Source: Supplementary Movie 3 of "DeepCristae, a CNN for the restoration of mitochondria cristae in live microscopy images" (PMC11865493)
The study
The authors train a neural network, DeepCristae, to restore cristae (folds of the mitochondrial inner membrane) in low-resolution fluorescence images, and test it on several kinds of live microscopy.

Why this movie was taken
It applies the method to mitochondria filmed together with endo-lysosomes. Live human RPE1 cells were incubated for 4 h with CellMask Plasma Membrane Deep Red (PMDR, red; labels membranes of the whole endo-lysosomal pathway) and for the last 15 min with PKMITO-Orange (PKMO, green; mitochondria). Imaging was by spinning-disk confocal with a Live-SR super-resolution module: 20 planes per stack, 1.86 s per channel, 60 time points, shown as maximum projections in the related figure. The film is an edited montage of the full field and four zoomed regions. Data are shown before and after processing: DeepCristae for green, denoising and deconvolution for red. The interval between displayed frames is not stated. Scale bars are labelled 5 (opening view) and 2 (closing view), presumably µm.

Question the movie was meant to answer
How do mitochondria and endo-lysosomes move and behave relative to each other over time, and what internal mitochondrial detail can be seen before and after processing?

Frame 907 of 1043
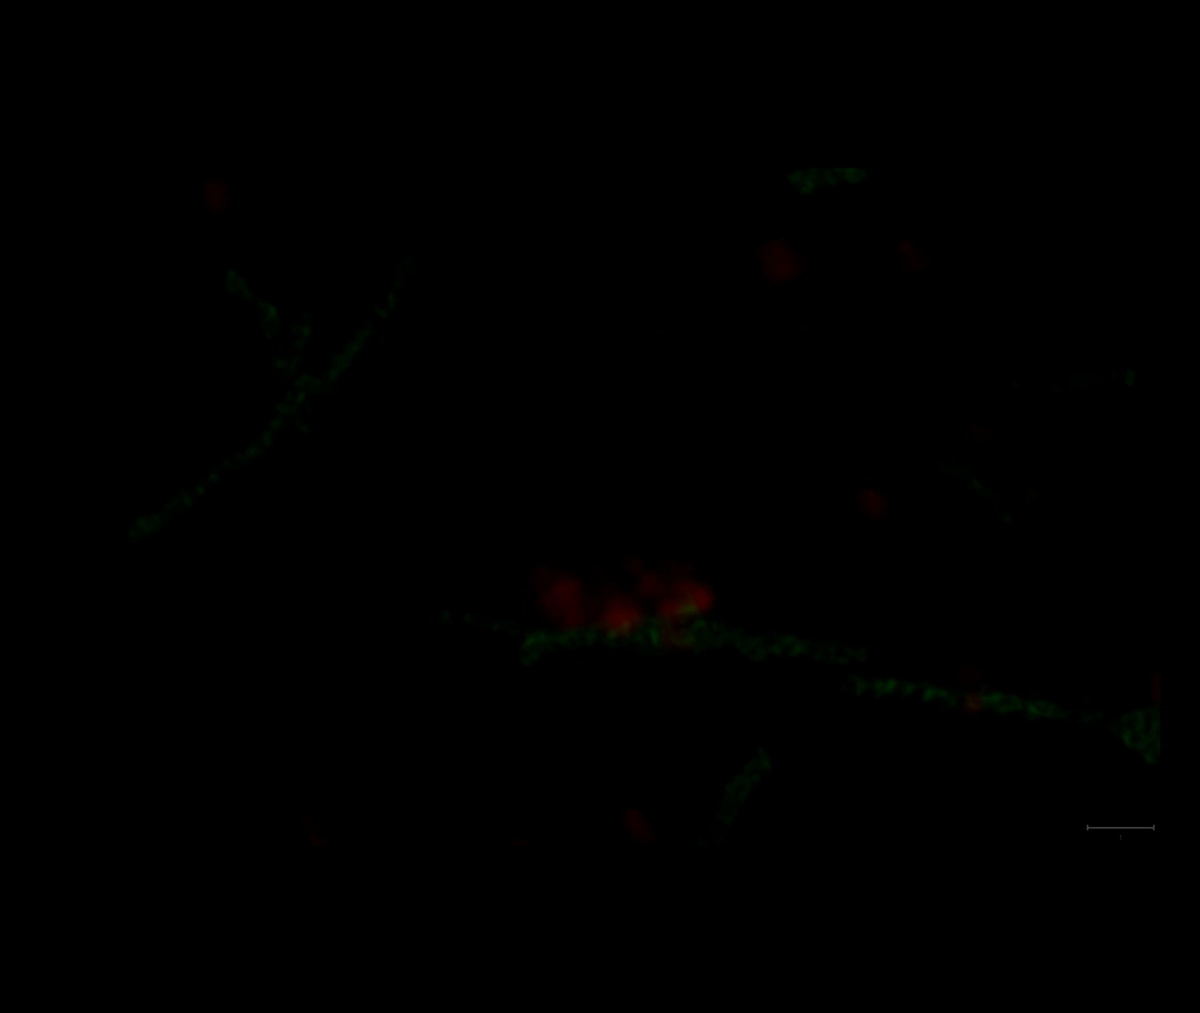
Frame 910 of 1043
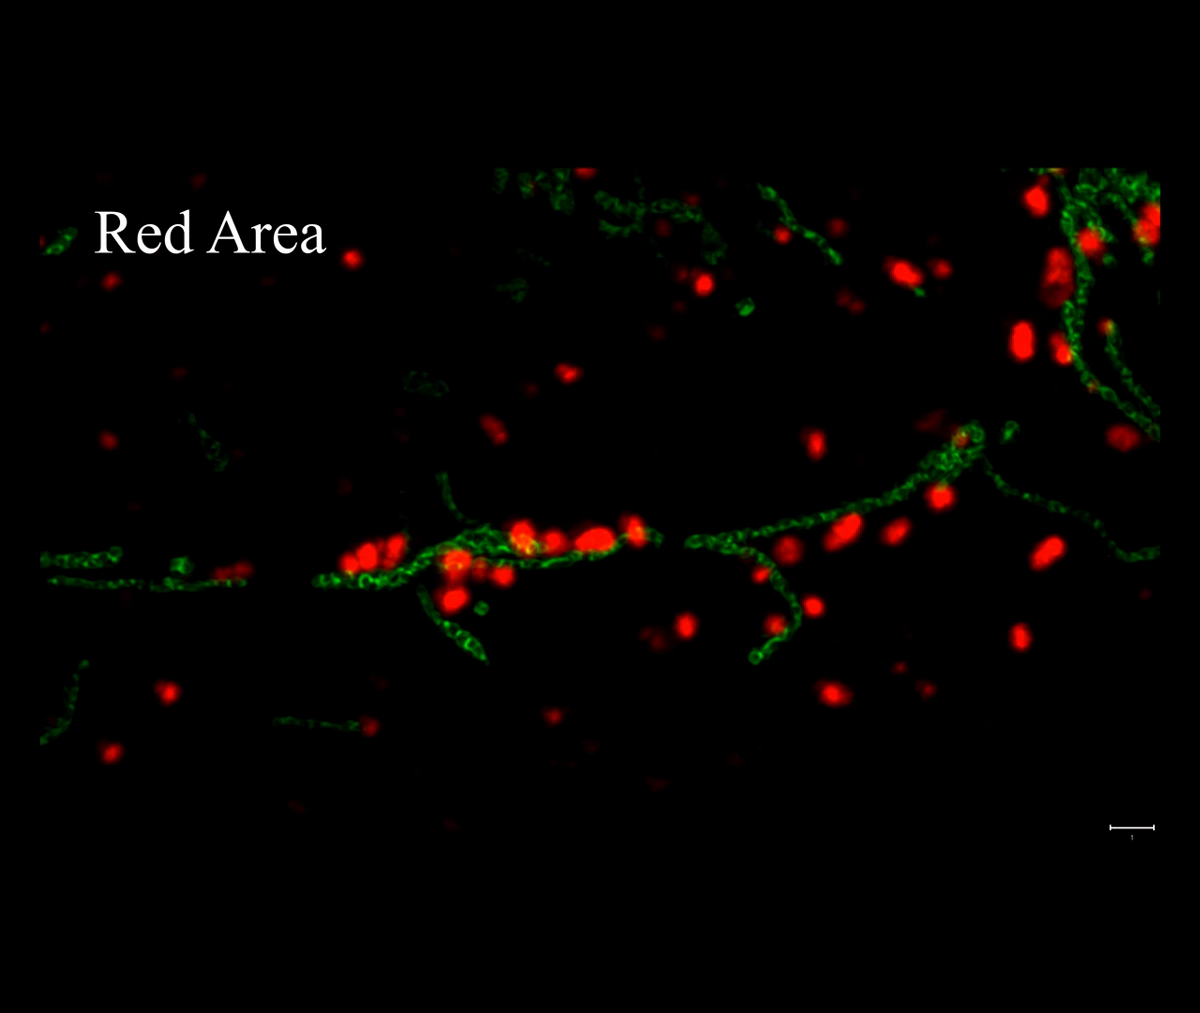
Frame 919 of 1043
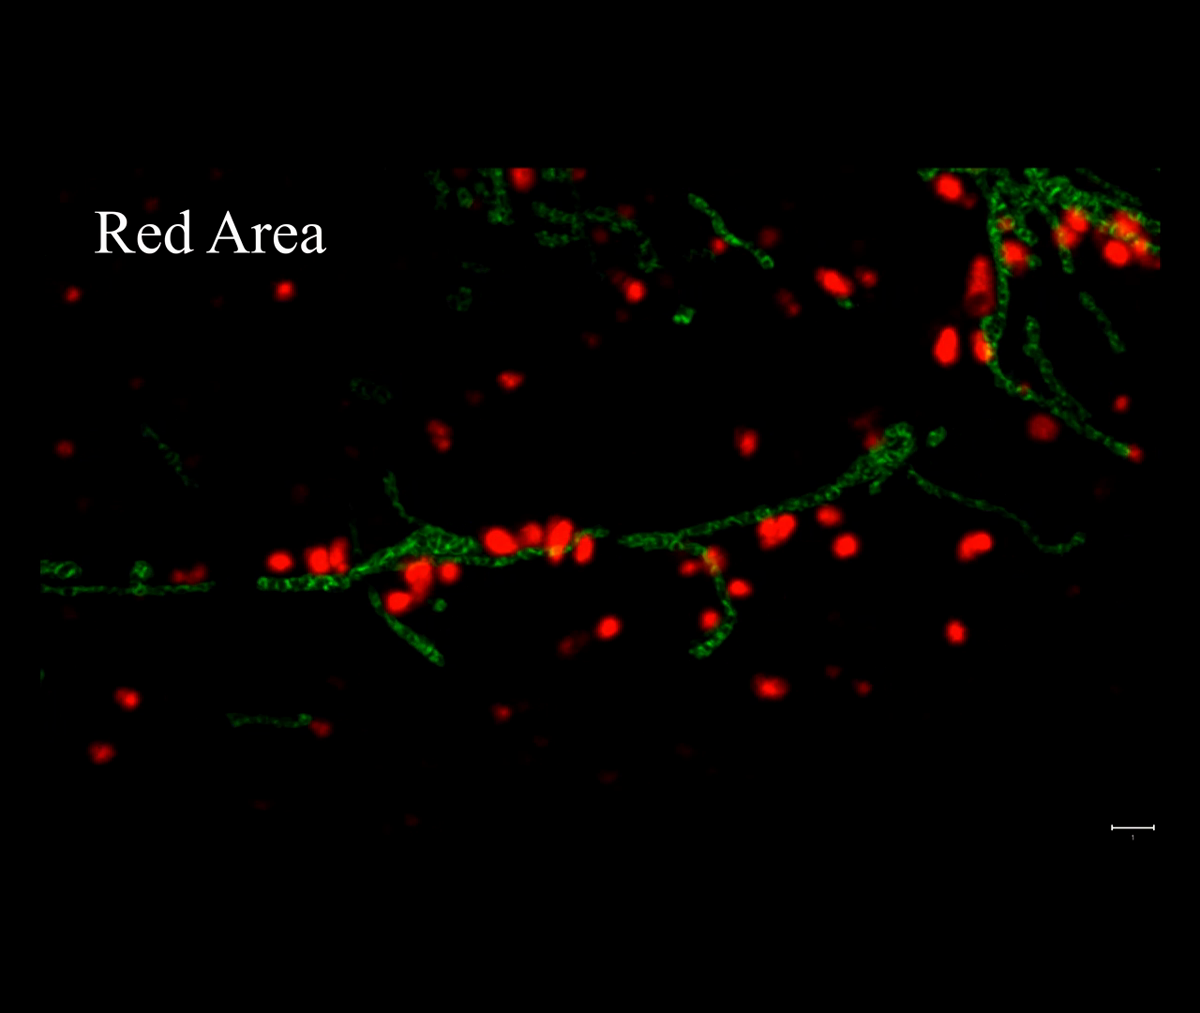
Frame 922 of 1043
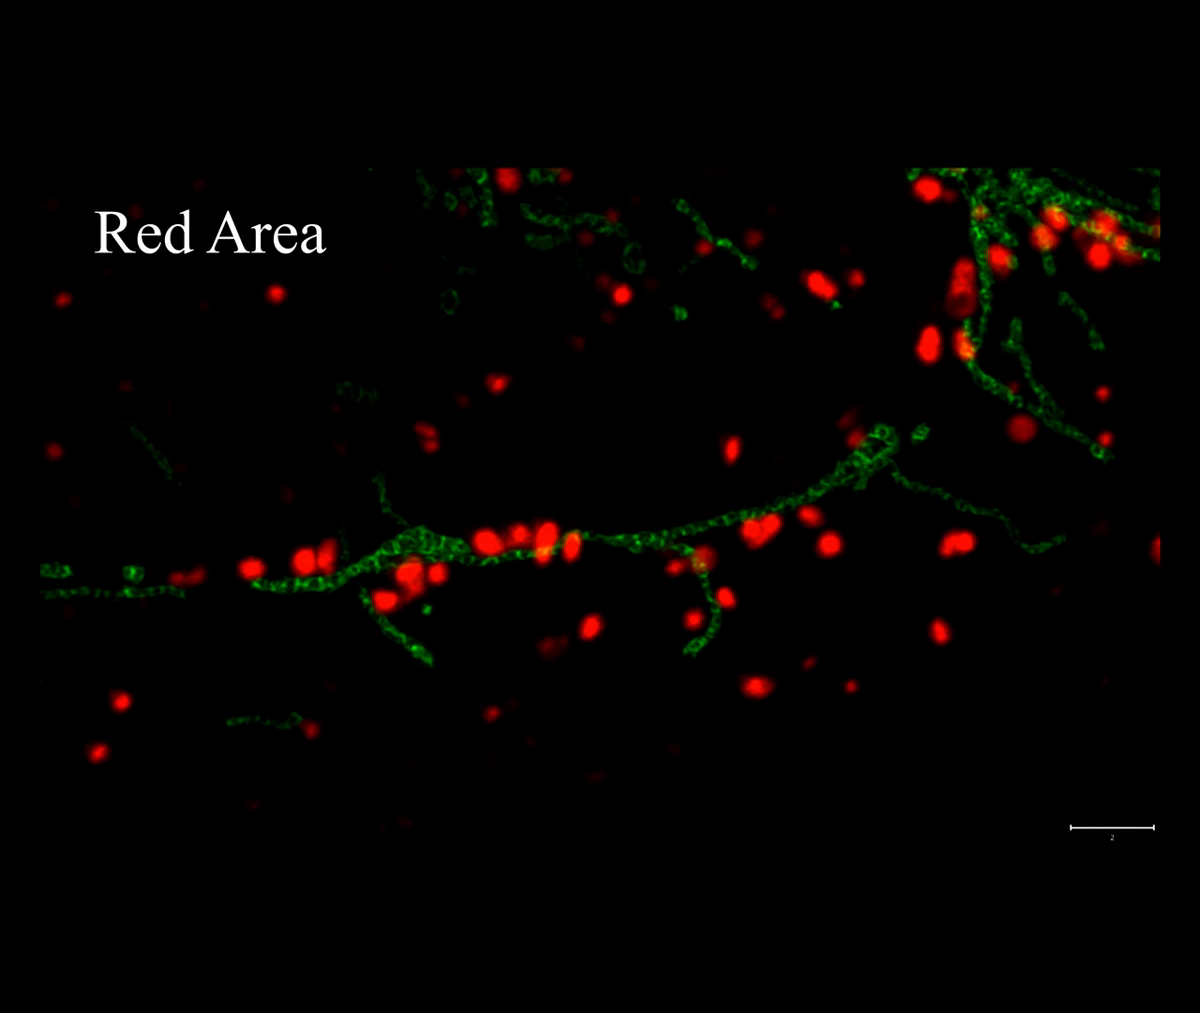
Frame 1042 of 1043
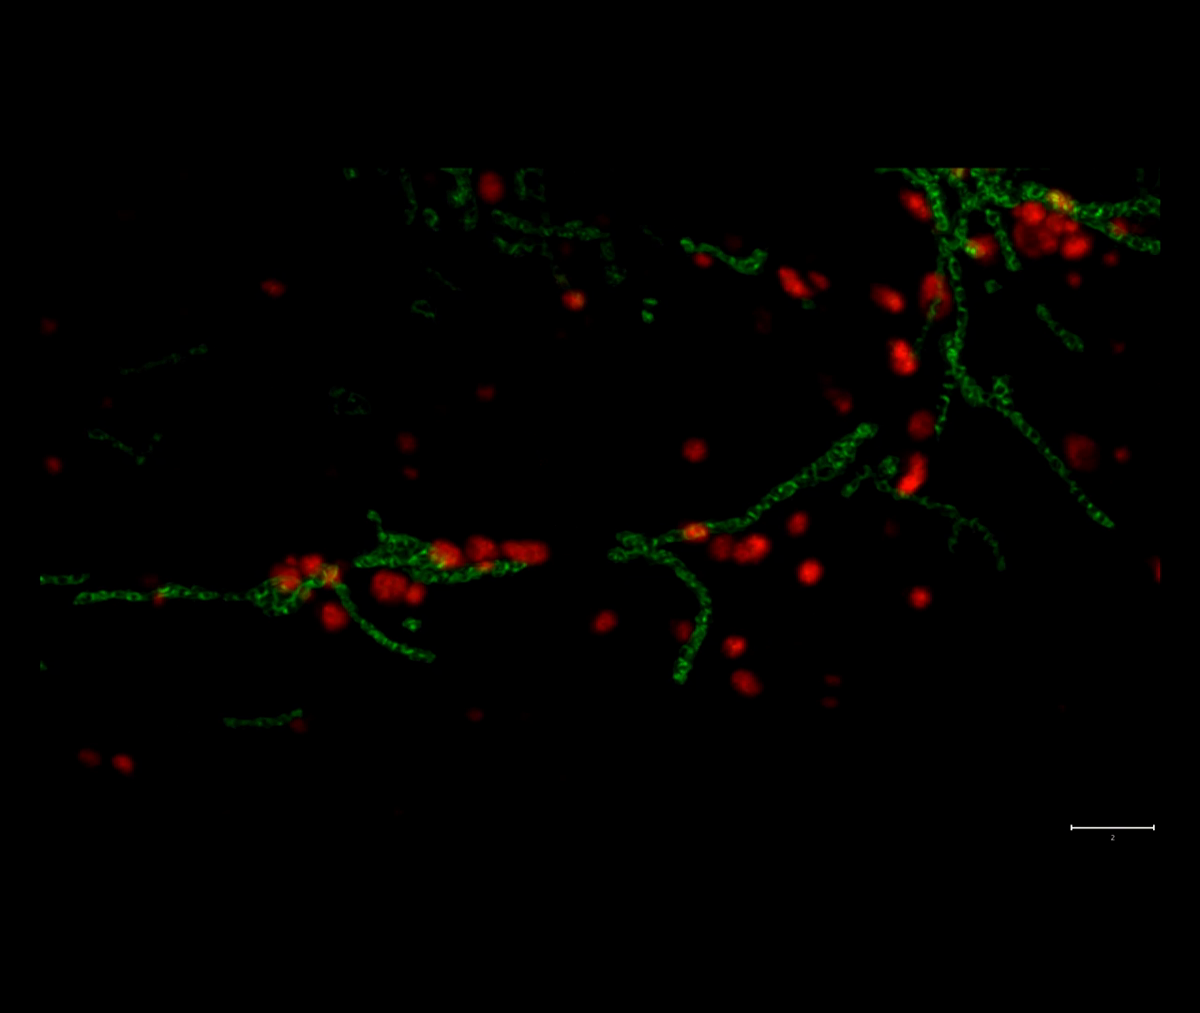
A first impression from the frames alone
An endo-lysosome crosses between two mitochondria with a mitochondrial fragment trailing it. Seen: at 1012 an endo-lysosome lies at the left-behind tip, where the film marks transfer. By 1042 an endo-lysosome overlaps the hooked mitochondrion's straight tubule and the facing end looks forked. My frame-by-frame notes followed a PKMO-positive piece about half a micrometre long trailing it across and meeting that end. Known: organelle hitchhiking has been described for other cargo. Inference: endo-lysosomes might ferry mitochondrial material between mitochondria. Alternatives: both ride one microtubule, or the piece is inside or on the endo-lysosome as degradation cargo.

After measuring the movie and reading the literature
Endo-lysosome seems to tow a mitochondrial fragment across
In one event, a half-micrometre piece of mitochondrion crosses a gap of about 2 micrometres behind an endo-lysosome and comes to rest against a second mitochondrion, as the paper itself shows and describes; whether it was pulled, and whether it fused, is untested.

This rests on one event in one cell. The tests that would show pulling or delivery (microtubule and ER labels, z-planes, perturbation, content transfer) could not be run.

What is seen: a mitochondrial tubule breaks in two between frames 927 and 931. An endo-lysosome sits at the break and stays with the left-hand stump. From about frame 981 the end of that stump looks like a separate piece, half a micrometre long and 0.3 um wide. For about thirty more file frames the piece and endo-lysosome remain neighbours, centres 0.4 to 0.86 um apart. Between frames 1013 and 1017 both move about one micrometre to the right, endo-lysosome leading. The piece then advances unevenly, slips back 0.24 um, and by frame 1037 meets the facing tip of the hooked mitochondrion, which then looks forked. The endo-lysosome continues along that mitochondrion alone.

The first reader's observation is therefore right. Bleed-through is too weak to make the fragment (8-9 against 44-56 display units), and the piece is present in the unprocessed panels of Fig. 8a.

The interpretation is partly supported. Long association, the similar step and separation on arrival favour towing. Against it, the spacing is not fixed, the fragment slips back, and its last approach comes when the endo-lysosome already overlaps the hook. Separate motors on one track remain a serious rival. Degradation cargo is unlikely, because the piece is left outside the red body. Fusion cannot be judged: the outlines join at 1037 and 1041 but separate at a moderate threshold at 1043, and the film ends. One unaccompanied mitochondrial spot stayed within 0.4 um along each axis, too small a control. Another small endo-lysosome appears in the gap without cargo, and one in the Green Area leaves a mitochondrial end without it. None of the sampled frames of Movie 4, the one informative other film, shows a similar crossing.

The finding is already in the paper. Its text describes endo-lysosomes "appearing to pull a small mitochondrion from one to another elongated tubules", citing the red inset of Fig. 8a, whose T47 and T54 panels show this event. Han and colleagues had earlier reported small mitochondria bound to and moving with lysosomes, and one passed between two lysosomes. Mitochondria also hitchhike on ER tubules. This check adds only the fragment's timing, the size of the step, and the caution that neither pulling nor fusion is shown.

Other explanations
1. Independent transport of both organelles along one path, each with its own motors: about 30%. For: collinear path, varying separation, the backward slip. Against: long prior association and a similar simultaneous step. Not excluded.
2. A third, unlabelled structure such as an ER tubule moves both: about 8%. Mitochondrial hitchhiking on ER tubules is published (PMC11318672). Untested here.
3. The fragment is degradation cargo inside the endo-lysosome: about 5%. Against: it lies beside and behind the red body at 1017-1031 and the endo-lysosome leaves without it. Overlap before the crossing cannot be resolved in depth in a projection.
4. Bleed-through or network artefact: under 2%. Against: green levels and unrestored thumbnails.
End state: docking and fusion cannot be told apart.

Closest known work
Nearest, opened: PMC11865493 (source): same event, same reading, no tracking found.
Nearest outside, opened: PMC5670236 (Han 2017): SIM in U2OS cells; mitochondria smaller than lysosomes "remained bound to a lysosome" and moved with it, and one mitochondrion was transferred between two lysosomes. Same: small mitochondrion moving with a lysosome. Differs: hand-over between lysosomes, not from one mitochondrion to another.
Opened: PMC11318672: mitochondria hitchhike on ER tubules through REEP5-MFN1/2; a LAMP1-REEP5 chimera with MFN2 raised contact with lysosomes. Differs in carrier or is engineered.
Opened: PMC8429648: lysosomes recruited to mitochondrial division sites; bears on fission, not transport.
Abstract only: PMC6890474: RNA granules hitchhike on lysosomes.
Left as new: nothing as a phenomenon; only the tracking of this event.

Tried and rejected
- Bleed-through as the source of the fragment: rejected.
- Network hallucination: rejected from unrestored panels.
- Endo-lysosome swallowing the fragment: not supported.
- Two automatic trackers lost the target after frame 1013; the crossing relies on seeded fragment positions and, for the endo-lysosome at 1017, an eye reading. The velocity correlation asked for was therefore not obtained.
- Displayed frames could not be matched uniquely to time points, so no speed is claimed; figure T47 to T54 spans 26 s.
- Green Area contact: an endo-lysosome leaves and the mitochondrion stays; no transfer.
- Unaccompanied fragments: only one spot measured, too few to test causation.
- A small endo-lysosome in the same gap without cargo at 1031.
- No repeat in Movie 4 samples.

